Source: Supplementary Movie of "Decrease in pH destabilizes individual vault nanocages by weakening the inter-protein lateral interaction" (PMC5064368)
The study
Vaults are hollow protein cages whose shell is made of 78 copies of major vault protein (MVP), arranged as two identical halves. The authors use atomic force microscopy (AFM) in liquid, with bulk methods, to test how pH affects their structure.

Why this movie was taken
To follow the same individual particles in real time during a pH change. Recombinant vaults (MVP expressed in insect cells) were adsorbed on graphite (HOPG) at pH 7.5; syringe pumps then gradually exchanged the buffer to pH 5.2. No cells and no fluorescence: this is AFM topography, with colour showing height (in similar images of the paper, white is highest, then brown, then purple for the substrate). In the paper's AFM images, reclining full vaults look barrel-shaped and half-vaults circular with a central protrusion. A full vault is about 40 × 40 × 67 nm; the field is roughly 600-700 nm wide. The paper describes 32 images, with 95 min from the start of exchange to the last; this file has 18 frames and no printed clock, so exact frame times are unsure.

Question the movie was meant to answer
Do the shape and height of individual adsorbed vaults change as pH is lowered, and if so, how, where and when?

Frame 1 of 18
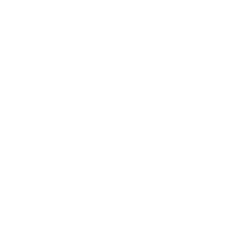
Each vault is a closed protein barrel: 78 MVP chains run lengthwise from waist to cap, 39 per half, and the two halves meet at the waist through non-covalent contacts between the chains' N-terminal ends. Vaults are abundant in the cytoplasm of many eukaryotes, but their function is unsettled; a cage that holds cargo must open somehow, and acid, as in maturing endosomes, is one plausible trigger. Protonating side chains could weaken the waist, soften the wall or loosen the caps, and lowering pH from 7.5 to 5.2 on the same particles should help distinguish these.

At the start, presumably still near pH 7.5, the adsorbed vaults are tall and mostly smooth. Two neighbouring particles are elongated, as expected for intact barrels lying on their sides, with no cleft at the waist, but the lower one already has a lumpy, notched end. Several others are rounder, one with a small attached piece; these could be half-vaults, tilted or upright vaults, or barrels flattened by graphite, since no clear central protrusion settles it. All look wider than a 40 × 67 nm vault, probably from tip broadening, so height is the safer measure. Low, irregular pieces between them are probably MVP fragments or broken shells, so some damage predates acidification. One frame cannot show any response yet.

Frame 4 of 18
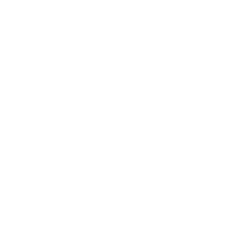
The vaults are still holding as closed shells. If acid has begun to reach them, their MVP contacts are not visibly failing yet: the two elongated barrels keep tall, continuous ridges with no cleft at the waist, and the rounder particles remain high, without collapse. Known vault structure offers a reason to expect a lag, since many weak contacts share the load along the waist and between neighbouring chains, so a few protonated residues need not open the cage. Slow buffer exchange could equally mean the local pH has barely fallen.

The lower barrel's ragged end now looks more pointed, perhaps a loosely held cap or attached MVP fragment shifting, but one particle cannot show a pH effect. Most particles look broader, and so do several low fragments, which suggests a changed tip rather than swelling vaults. The two vaults with straight-cut edges were probably interrupted by lost tip tracking along scan lines, not broken in half.

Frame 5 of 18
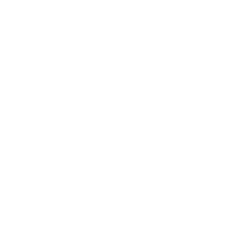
The vault shells are still intact, with no sign yet that acid has opened or softened them. The two particles that looked sliced in the previous scan, one at the edge of the field and one below the barrels, now have complete, rounded outlines. A broken MVP shell would be unlikely to restore itself like this, so the lost-tracking explanation holds. Both barrels keep a high ridge across the waist, and the rounder particles show no clear loss of height.

The lower barrel keeps its pointed end with a small raised knob, so that feature is a lasting irregularity, perhaps a displaced cap or attached fragment. The thin streak along its flank follows the scan direction and is more likely tip instability than a peeling wall.

Low material beside the upper barrel now appears as a narrow, bent strand rather than two lumps. Loose MVP pieces probably shift more easily under the tip than closed cages, though a changed tip could also alter their outline.

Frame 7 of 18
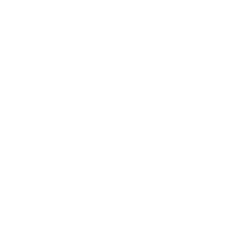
The closed vaults are still carrying their load: neither barrel has split at the waist or clearly lost height. The lower barrel's ridge now has two high patches, and the upper one looked similar a scan earlier, but this comes and goes and is too weak to call a dimple in the MVP wall. The step across the upper barrel's flank lies on the same scan line as the flat edge of the rounder vault beside it, so a tip jump explains both better than acid damage.

The loosely held protein is less stable. The lower barrel's ragged end has small knobs that rearrange between scans, and a thin bridge now reaches toward the rounder vault; this may be displaced MVP or material dragged by the tip. The small piece attached to that rounder vault has largely gone, probably swept off. The bent strand again appears as two lumps, so its change was not lasting. None of this yet points to pH.

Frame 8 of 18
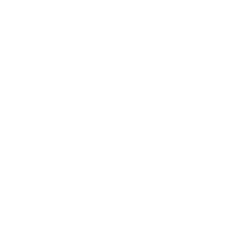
The vaults still resist opening. With cleaner tip tracking, the step on the upper barrel and the flat edge on the rounder vault beside it have vanished, and both shells show continuous outlines, so neither was damaged there. Neither barrel is cleft at the waist, and the rounder vaults remain tall.

Both barrels' ridges are now uneven, higher in one half than the other, with a weak dip between patches on the lower one. Local softening of the MVP wall could begin this way, but the rounder particles are also highest toward the same side, so scan direction or tip shape may explain much of it. The dip needs to persist and deepen before it counts as a response.

The bridge from the lower barrel's ragged end has gone, while its knobs remain. That fits a weakly held strand, or material dragged by the tip, beside a cage whose main wall holds. The streak across the lowest vault follows a scan line and is probably not a crack.

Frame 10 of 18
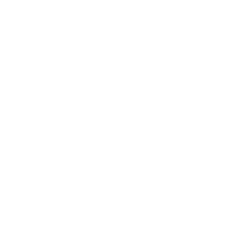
One vault has now changed beyond the usual scan-to-scan flicker: the lower barrel has turned by roughly 20° on the graphite, pulled away from its neighbour and lost height. Its ragged end was still breaking into small knobs one scan earlier; now that end is blunt, with a single raised knob, and the ridge is lower and rougher while the vaults next to it stay tall. This is the clearest sign so far of softening or partial collapse of an MVP shell. Protonation may have loosened contacts between chains, letting the wall sag under the tip.

It may not be alone: the large vault at the top has lost part of its high crest and narrowed, more mildly, though one scan cannot show that this lasts. The lower barrel was irregular from the start, and the tip could have trimmed its loose MVP and rolled it onto another side, so acid is not the only explanation. It has not split at the waist. The upper barrel also has a more tapered outline and two separate high patches, but remains tall. The lowest vault's streak has vanished, confirming that it was not a crack. Whether the height loss persists and spreads is the test.

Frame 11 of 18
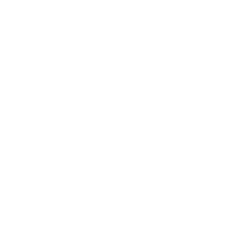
The lower barrel's collapse is holding: its shell stays lower than its neighbours for a second scan, so the height loss was not a one-scan tip error. It has not turned or sunk much further, and the raised knob at its blunt end has nearly merged into the outline. The MVP wall has probably settled into a flatter, still closed shape, though tip damage to an already irregular vault remains possible.

The large vault at the top is losing height too, more slowly: its crest, which dropped one scan ago, is lower still, although its far edge now runs out of the field. With no lumpy end or visible rotation there, this looks more like a gradual sag than a tip pushing a loose particle over. The other vaults have not followed. The upper barrel keeps its two high patches without a cleft at the waist. The large rounder vault near the field's edge now has a narrow oblique groove cutting off its lower shoulder. Because the groove crosses the scan lines, it could be a real crease where neighbouring chains are yielding, but it must persist to count. The lowest vault's comb-like edge follows the scan lines, so it is probably poor tracking rather than a torn shell.

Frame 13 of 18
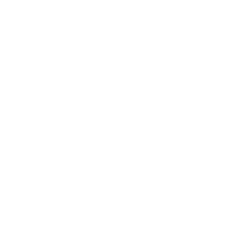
A further shell is now giving way, at one end rather than at its waist. The upper barrel lost one of its two high patches: the end away from the nearby low fragments sank and its flank drew inward one scan ago, and that end has sunk further while the other half remains tall. Protonation may be loosening MVP contacts locally, letting part of the wall sag. The sharp step and notched edges now seen on this barrel follow scan lines, so poor tracking exaggerates the change.

The lower barrel stays flattened but closed, making its collapse look lasting. The large vault at the top, now fully in view, is lower again; it has been below its early height in each of the last four scans, so its sag is also lasting. The lowest and the two rounder vaults remain tall, arguing against a general height-scale shift.

The oblique groove on the large rounder vault is fainter but still marks off a low shoulder, so a weak spot there is more likely, though not certain. The notch at the foot of the smaller rounder vault has a straight, scan-line edge and needs another scan. The lowest vault's comb-like edge vanished, confirming poor tracking.

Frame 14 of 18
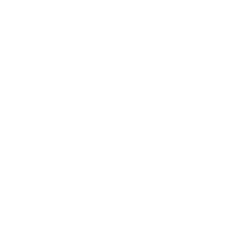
Damage now spreads to several shells, and MVP walls are giving way in patches rather than whole cages deflating evenly. The large vault at the top, sagging for several scans, drops sharply, and one end has broken into low lumps. Its straight step follows a scan line, so tracking shaped that edge, but the low material beyond it suggests real wall loss. The lower barrel has dropped along one flank to a low shelf beside a narrow ridge, so "flattened but closed" probably no longer holds.

The large rounder vault near the edge has lost its highest peak, and its low shoulder has sunk to a small tag, strengthening the case that its groove marked a weak spot. The smaller rounder vault now has a low shelf at its foot, where it was notched one scan ago. The upper barrel's end remains low while its other half is still the taller part.

Even the lowest vault is somewhat lower, most vault outlines shrank by about 10–20% in this one scan, and several low fragments sank or shrank. Part of this step is therefore probably shared, from a sharper tip, harder contact or a longer gap between scans. It cannot explain the patchiness or the much larger drop of the top vault. Protonation may be loosening contacts between chains until patches yield, with the tip finishing the job; no barrel has cleanly split into halves.

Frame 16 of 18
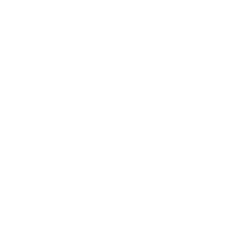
The MVP shells keep losing height in patches, leaving lower remnants attached to parts that still stand. The lower barrel has changed most: its last high patch sank one scan ago and has not recovered, leaving a low, roughly level ridge of three or four knobs. Its outline stays elongated with no clean waist split, so the roof has probably sagged while MVP stays stuck to graphite. At the top, one end of the large vault has dropped almost to fragment height, beside a taller, uneven remainder. The upper barrel's failing end has shrunk to a narrow low tip, while its other half remains the taller part.

The large rounder vault has not regained its lost peak; it is lower and smaller again, and now has a low shoulder opposite its tag, seen in only one scan. The smaller rounder vault keeps a low shelf at its foot, and the lowest vault has kept sinking. A strand briefly linked these two, then vanished, probably loose protein dragged by the tip. The pair of small fragments near the field's margin has almost gone, so loose MVP is leaving the graphite as well.

Patchy loss fits acid-weakened contacts between chains, but loss of debris shows that repeated scanning, detachment or a changing tip could contribute, and one movie cannot separate them.

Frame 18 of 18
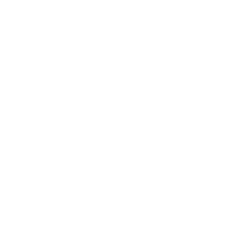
The vaults are now breaking down over much of the field, after one scan of little change and then an abrupt loss. The lower barrel has lost its elongated form: a compact lump roughly half its length remains, ringed by low bits where its shell lay, so MVP is fragmenting rather than just sagging. The upper barrel has lost its tapered end facing the low fragments and is now lower and nearly round, about half its early length. The lowest vault and its rounder neighbour, both sinking for several scans, are suddenly low and knobby. The vault at the field's corner, tall in early scans, leaves only low material in view. The large rounder vault remains highest, but its tag is gone.

One low cluster at the margin keeps its outline and nearly its height, arguing against a simple scale shift, but smaller fragments have shrunk or gone. Acid has probably weakened contacts until walls fail, sometimes beyond one half. The upper barrel's rounded remnant could be a half-vault by size, but no resolved central protrusion supports that, and the other remnant is too small and irregular. The suddenness could reflect a longer time gap or harder tip contact. Without a constant-pH control, this movie shows late, uneven shell failure but cannot assign it to acid alone.

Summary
A vault's MVP chains run lengthwise from waist to cap, held by many weak side-to-side contacts, and its two halves meet at the waist. Such shared contacts may absorb some protonation before the wall fails. Here the shells stayed tall and closed through frame 8; steps, streaks and bridges seen then came and went, probably tip effects or loose protein. At frame 10 the lower barrel, irregular from the start, had turned by about 20° and lost height abruptly, and the large vault at the top began a slower sag. The upper barrel's end sank over frames 12–13. At frame 14 nearly every vault lost some height and breadth in one scan, the top vault most, and patches of wall fell. By frame 18 the lower barrel was a compact lump among small pieces, the upper barrel was short and rounded, and most other vaults were low and knobby. The file has no clock; if its frames evenly span the paper's 95 min, frames 10, 14 and 18 fall near 50, 73 and 95 min, but spacing may be uneven.

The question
Partly answered. Individual vaults do change shape and lose height as buffer exchange proceeds, late and at different times: two by frame 10, a third by frame 13, nearly all to some degree from frame 14. Loss is patchy, at ends, flanks and shoulders, and no clean waist split or clear half-vault appears. This fits weakened contacts between neighbouring chains better than simple separation of halves, though a brief split could fall between frames. In solution, rapid separation into halves was reported below pH 4 (PMC6680493), more acid than here. Substrate steps and one low cluster stay nearly constant, so a pure height-scale error is unlikely, but smaller fragments shrink or vanish and most outlines narrow together at frame 14, so a changing tip, harder contact or detachment probably adds to the loss. Local pH is unknown and repeated scanning at constant pH is not shown, so acid's role is inferred.

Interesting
1. The already irregular barrel failed most abruptly, while the top vault began sagging in the same scan and declined over several. A defect may remove neighbours that share load, turning a gradual sag into a sudden collapse. Low confidence: it is one particle of each kind. Score defects on many vaults beforehand, then compare failure times at pH 7.5 and 5.2 under equal scanning, with some areas imaged only at the end.

2. The upper barrel lost one end while its other half stayed taller through frame 17. Failure may start near a cap or shoulder and be slow to cross the waist. In a human vault structure lateral contacts are densest in the cap-helix region (PMC13347060), so the wall below the cap could be the weaker part. Moderate confidence in the uneven loss, low in its site. High-speed AFM with labelled caps, or cryo-EM of acidified vaults in solution, could locate it and exclude graphite effects.

3. Low pieces surround the lower barrel's remnant in frame 18, yet small older fragments dwindled from frame 14 and some disappeared. MVP may come away as patches of joined chains that later leave the graphite or are swept off. Moderate confidence in fragmentation, low in piece composition and fate. Mass photometry or native mass spectrometry could size the pieces released in solution; returning to pH 7.5 could test reassembly.

